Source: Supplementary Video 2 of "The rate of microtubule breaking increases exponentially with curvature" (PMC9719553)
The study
The authors let purified, paclitaxel-stabilized microtubules glide over glass coated with casein and full-length Drosophila kinesin-1, with no cells and no severing enzymes present. They measure the curvature of the filaments and ask whether, and under what circumstances, they break.

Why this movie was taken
It is the raw recording of experiment 2 of four repeats under the same conditions (1 mM ATP, about 500 kinesins per square µm, 24 °C). Microtubules are made of rhodamine-labelled tubulin and appear as orange lines on a dark background; the kinesin is not labelled. Single panel, epifluorescence, 100x oil objective, field of view 133.12 x 133.12 µm. Images were taken every 2 s (200 ms exposure) for 30 min; playback is 50x real time. The file has 181 frames, fewer than such a recording would give, so the interval between the frames shown is uncertain. No clock or scale bar is visible in the first and last frames.

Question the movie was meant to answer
How do individual microtubules move and bend on the motor-coated surface, and do they stay intact over time?

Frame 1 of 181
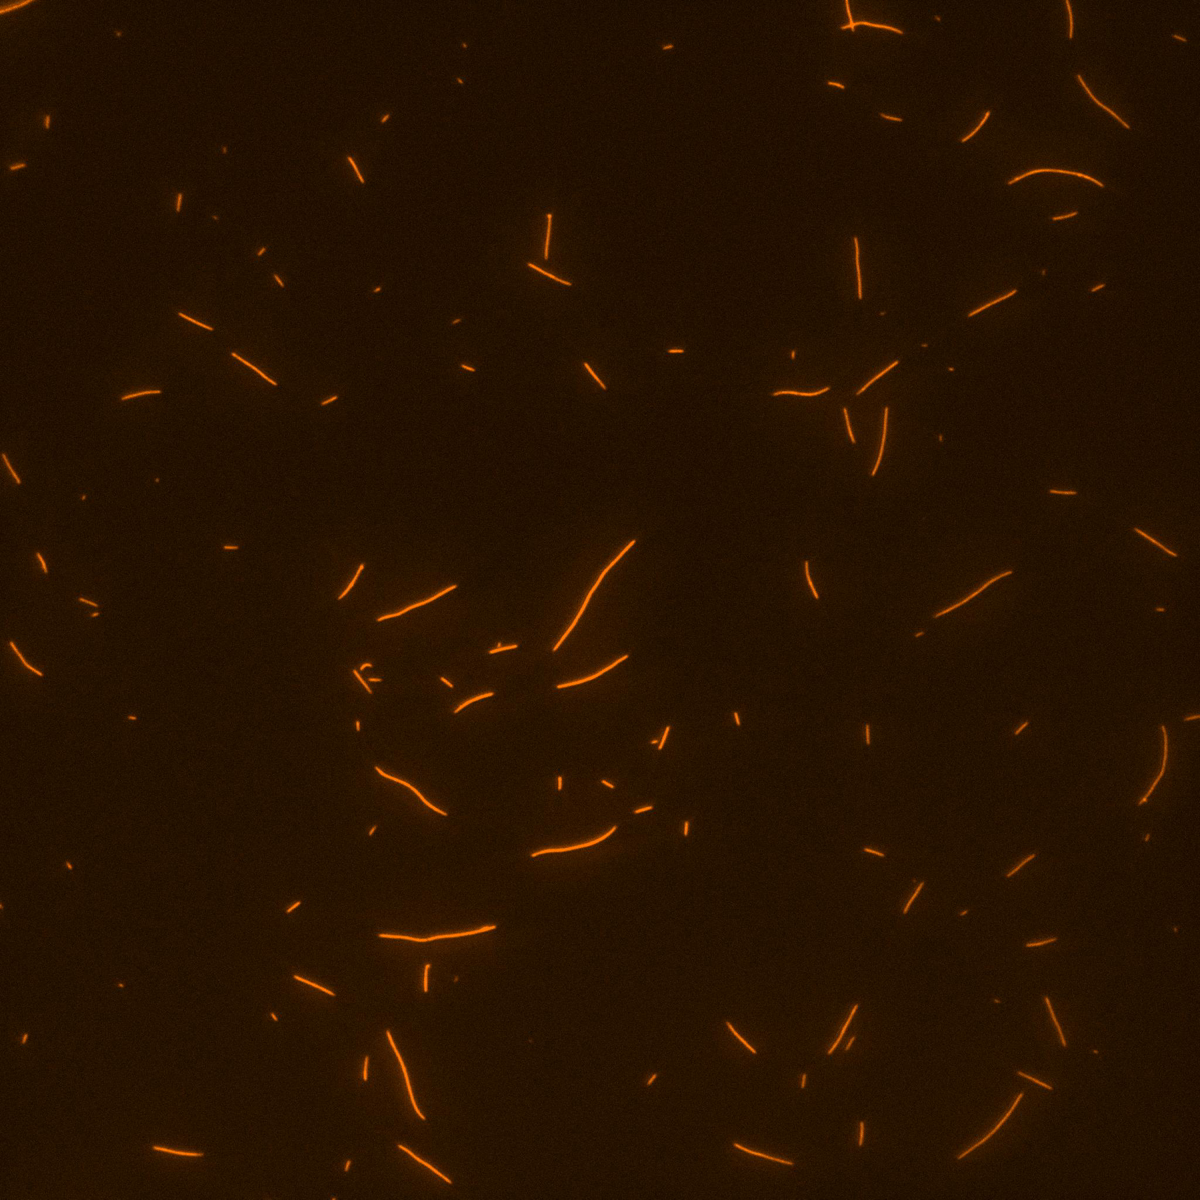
Kinesin-1 motors, held by their tails on casein-coated glass, bind microtubules with their free heads and step toward the plus end, one 8-nm tubulin dimer per ATP. Because the motors are anchored, the microtubule itself is pushed along with its minus end leading. In other gliding assays with near-saturating ATP this runs at somewhat under 1 µm/s. At about 500 motors per µm², all but the shortest filaments should be held by many kinesins at once, so only the tip ahead of the first bound motor is free to swing and set a new direction. Paclitaxel blocks depolymerization and no severing enzyme is present, so any filament that shortens abruptly into two pieces would point to mechanical failure of the lattice. The experiment asks whether motor-driven bending ever gets that far.

At the start the microtubules are sparse and mostly separate, from specks around 1 µm to filaments of about 15 µm, probably reflecting shearing during preparation. Most are straight or gently arced. Microtubules are stiff over millimetres, so these bends were probably imposed and held by the motors. One short filament in a small cluster is hooked with a sub-micrometre radius, perhaps snagged or damaged. A single frame cannot show motion, polarity or breakage.

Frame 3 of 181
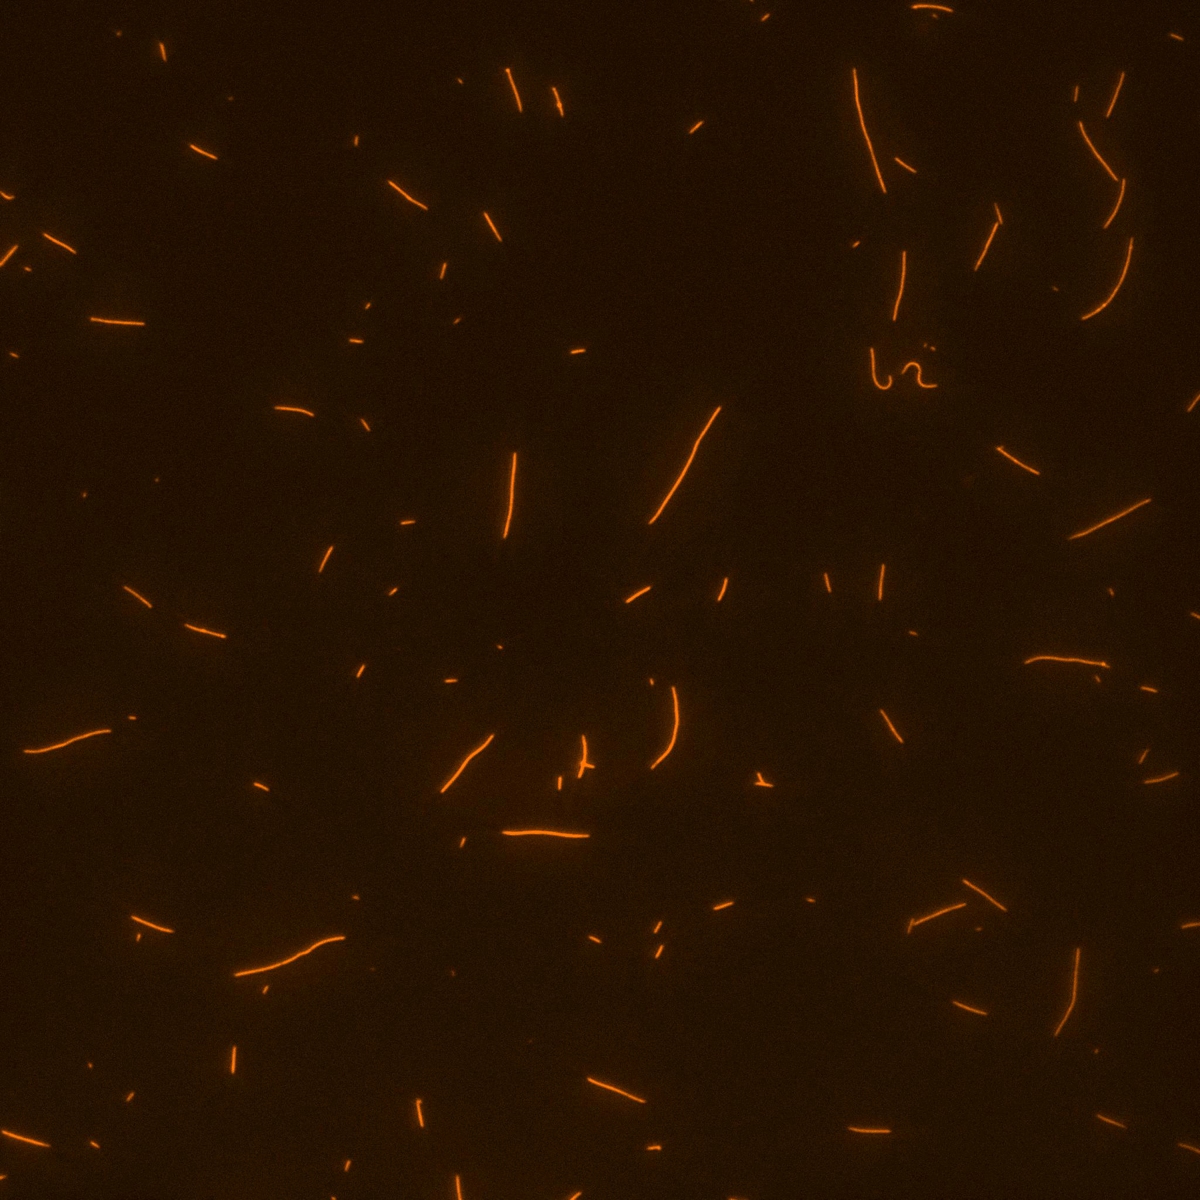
Kinesins drive most microtubules along their own axes, in unrelated directions, as expected of unaligned motors. The longest filament near the centre keeps its length of about 15 µm and advances about 9 µm per frame. If the 30 min recording is spread over 181 frames, each step is about 10 s, giving roughly 0.9 µm/s. A few short microtubules stay put, probably stuck or without productive motors.

Two microtubules, each 6–7 µm long, run nearly at right angles into a crowded spot in the upper right part of the field. They cross there, then fall behind their free-running neighbours, and one curls into a hook and the other into an S with bends of about 1 µm radius. Probably their leading tips were blocked, by each other or by a surface defect, while motors behind kept pushing and buckled them. A third microtubule passes through unbent. Both contours remain continuous, at about their original lengths, so even this tight bending has not visibly broken them.

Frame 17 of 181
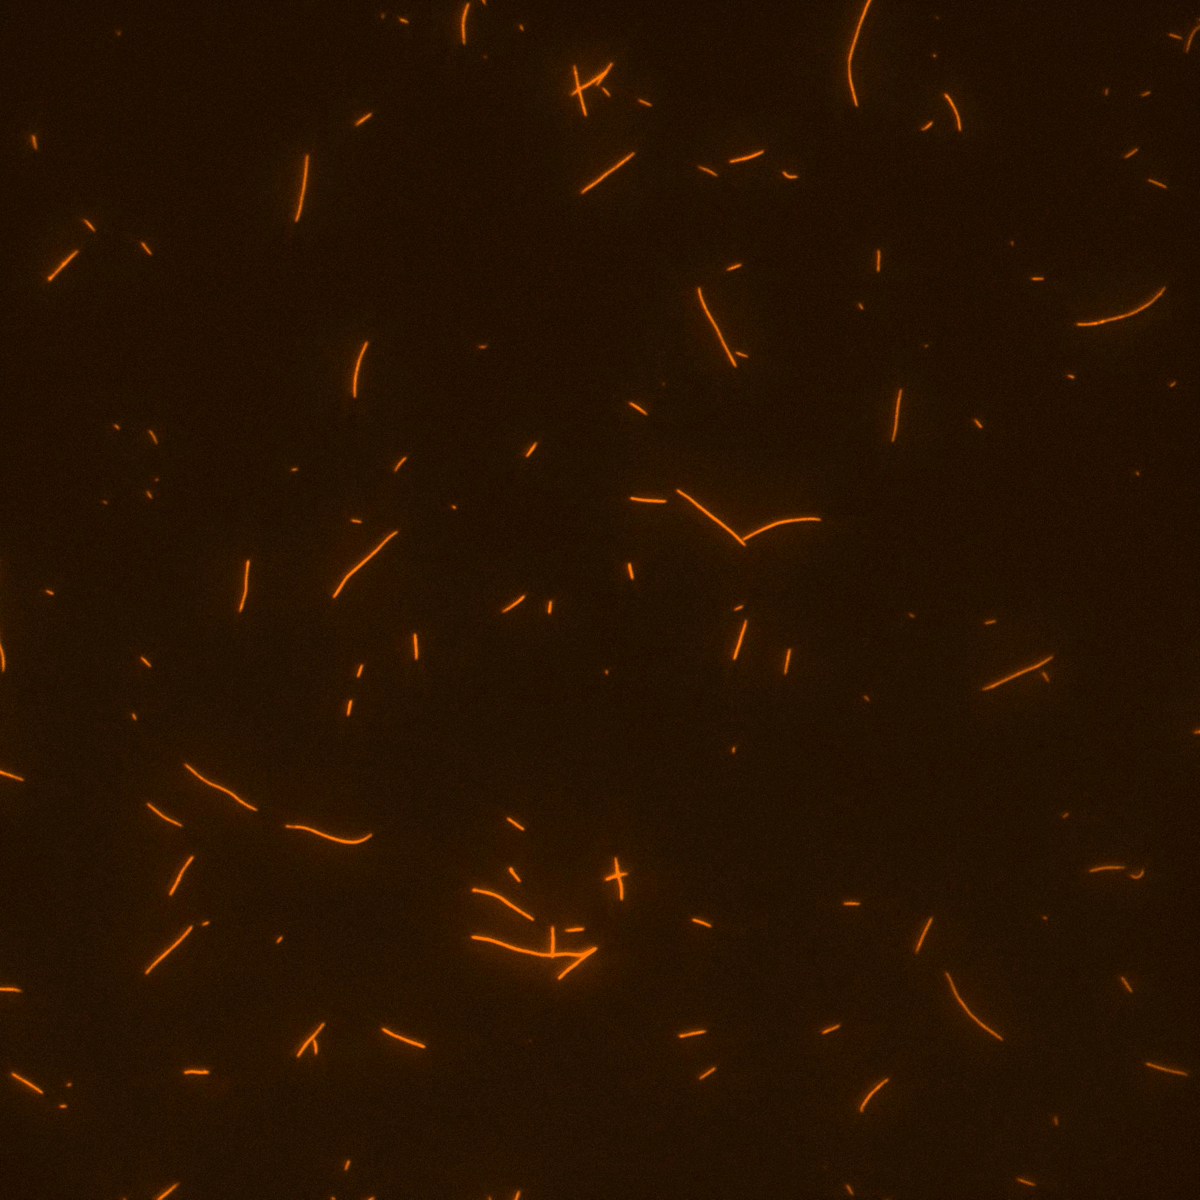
Kinesins keep propelling the microtubules. If frames are about 10 s apart, each mobile filament covers roughly 120 µm in this interval, close to the field's width, so most have been replaced or moved beyond recognition. Intactness can therefore be judged only from the population: filaments of about 14 µm still glide among many short ones, with no obvious shift toward fragments.

The hooked and S-shaped pair left their site within the first frame, so the block was transient, which weakens the surface-defect explanation. A gently curved filament of about 6 µm, matching the S, then leads away from where the S had its tip, so the S probably sprang open whole. I cannot identify the hook's successor with confidence.

Several microtubules now cross or touch. Near the centre, two straight-to-gently curved arms of about 9 µm meet in a sharp V. This is probably a chance meeting of two filaments, but one frame cannot exclude a kinked or freshly broken one. A short filament left of centre has stayed put with unchanged length throughout, as expected if it is stuck and paclitaxel prevents its depolymerization.

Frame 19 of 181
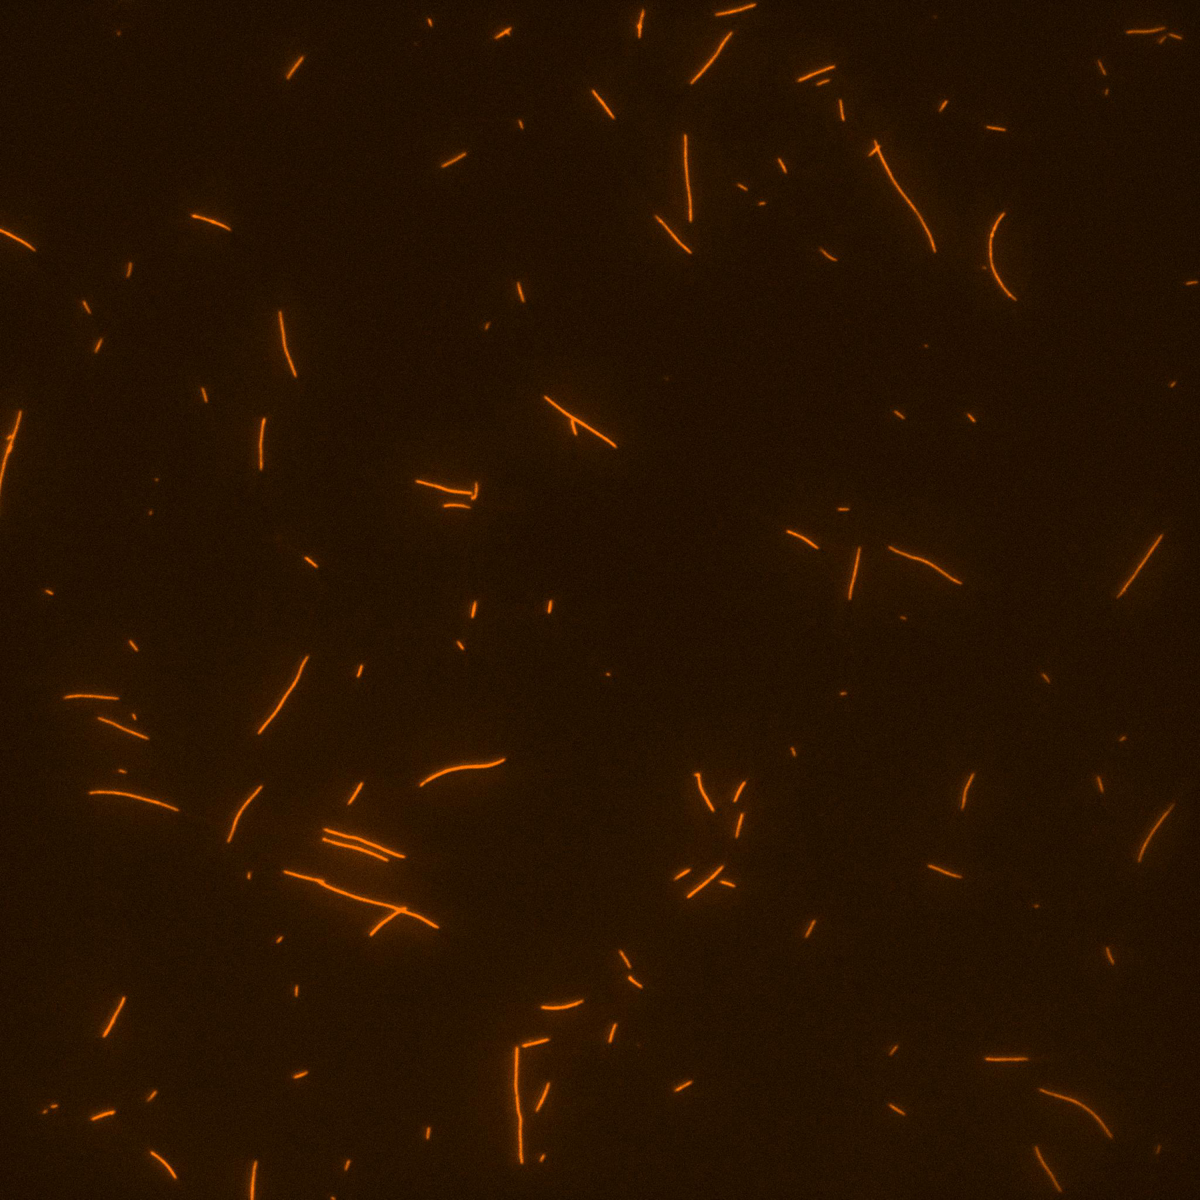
The kinesins have separated the two arms of the V, settling what it was. Each arm glides away along its own axis at about 9 µm per frame, trailing end last, and both keep their length of about 9 µm. Kinesin-1 drives minus ends forward, so both plus ends sat at the vertex. Two pieces of one broken microtubule share a polarity and could not both leave the break trailing a plus end. These were two filaments crossing, neither kinked nor broken.

Lower left, the parallel pair travels in opposite directions, so they are passing, not bundling. Beside them, the apparent 18 µm filament is the 14 µm one meeting an oncoming short microtubule, not growth.

Two filaments of about 10 µm change heading. One curves into a C of roughly 6–7 µm radius, the other swings through an S. Probably each leading tip fluctuates between motors, and the motors it binds hold that bend as the body follows. Both stay whole.

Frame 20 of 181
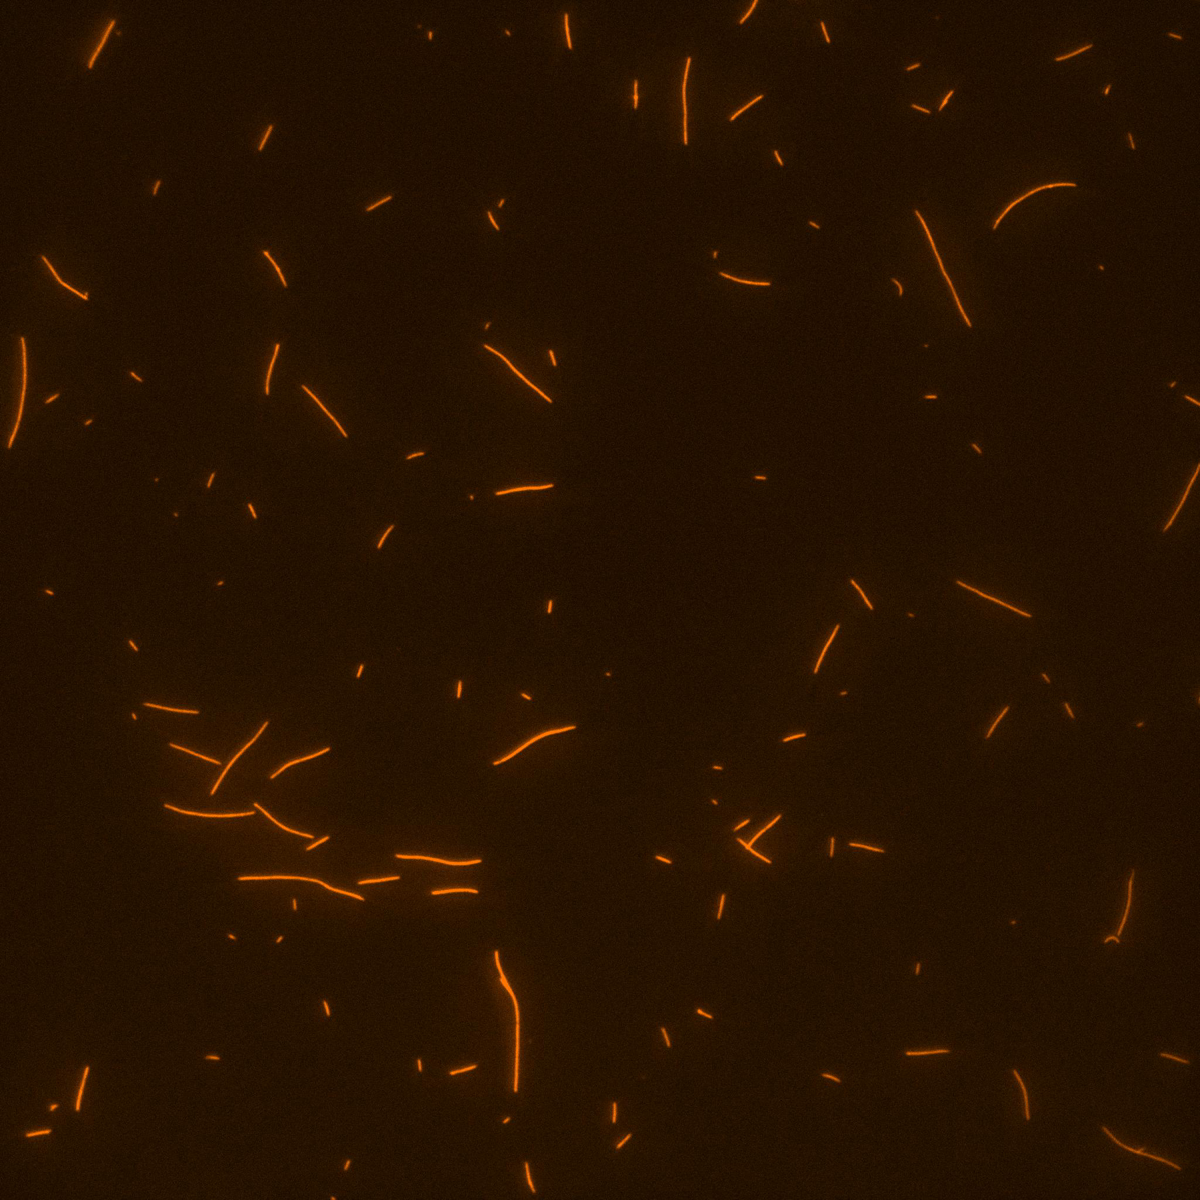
The kinesins carry the microtubules through several close encounters without visible breakage. In the lower-left crowd, the pair has slid apart in opposite directions, each filament keeping its length, and the 14 µm microtubule has emerged whole while both short ones that touched it moved on past. Such crossings probably succeed because a leading tip can lift over the other filament and rebind motors beyond it.

Above the lower edge, what looks like a 16 µm microtubule is probably the 13 µm one overlapped at its front by a short neighbour that turned alongside it, not growth.

The C-shaped filament advances as a new arc of similar length, its tip having turned the same way by roughly 70–80°. Chance tip steering or a curved lattice could explain that. The longest upper-right filament has straightened, so its earlier bend was reversible.

Two short microtubules now show hooks of about 1 µm radius, one touching a longer filament's leading end, which suggests a collision. Both look continuous.

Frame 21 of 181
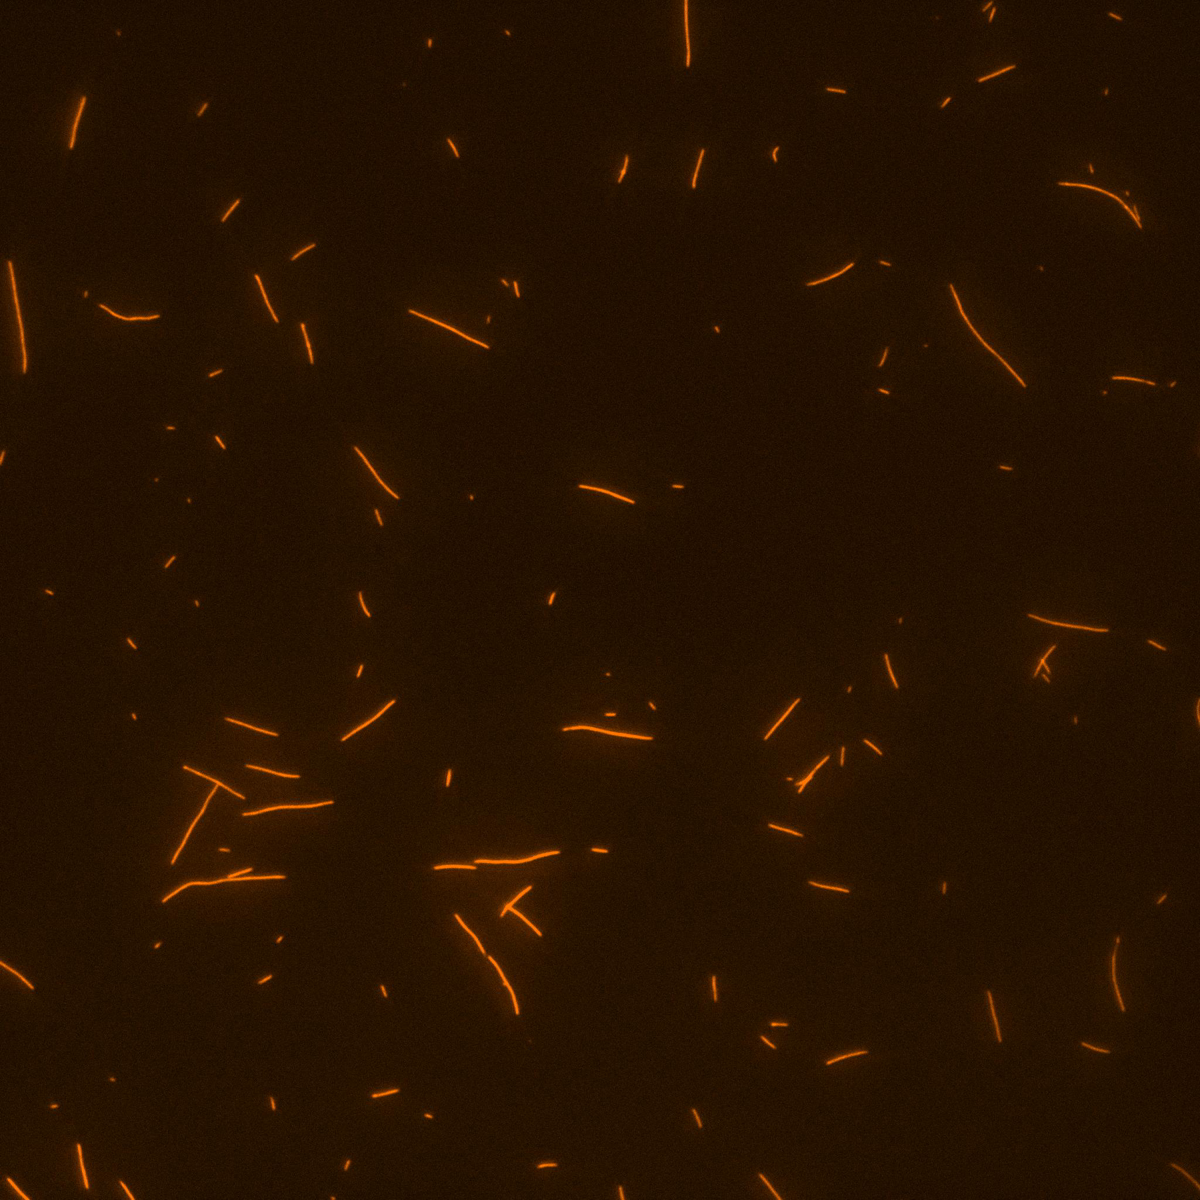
The gliding assay now shows its best candidate for a break so far. The 13 µm microtubule above the lower edge advances about 8.5 µm, judged by its trailing end, but its body is now two collinear segments of roughly 5 and 7 µm with a narrow gap. Together they match its former length. The 4.5 µm neighbour at its front has turned aside into the crossing pair just ahead, at the distance gliding predicts, so it is probably neither segment. In the three frames before, the filament already carried a faint dim notch about 5 µm behind its tip, where the gap now lies. Filaments that stay whole have similar notches, so this is only a hint of a weak point: a damaged lattice, or two filaments abutting in tandem, pulled apart by motors moving at slightly different speeds. In gliding microtubules lacking paclitaxel, local dimming preceded most breaks (PMC7611741). Fragments should keep the same polarity and travel the same way. The bend here was gentle, so extreme curvature is not an obvious cause.

Elsewhere, crossings leave filaments whole: the 14 µm microtubule keeps its length, and the new T is two microtubules of unchanged length meeting. The upper-right arc keeps turning in the same sense, modestly favouring a curved lattice over chance steering.

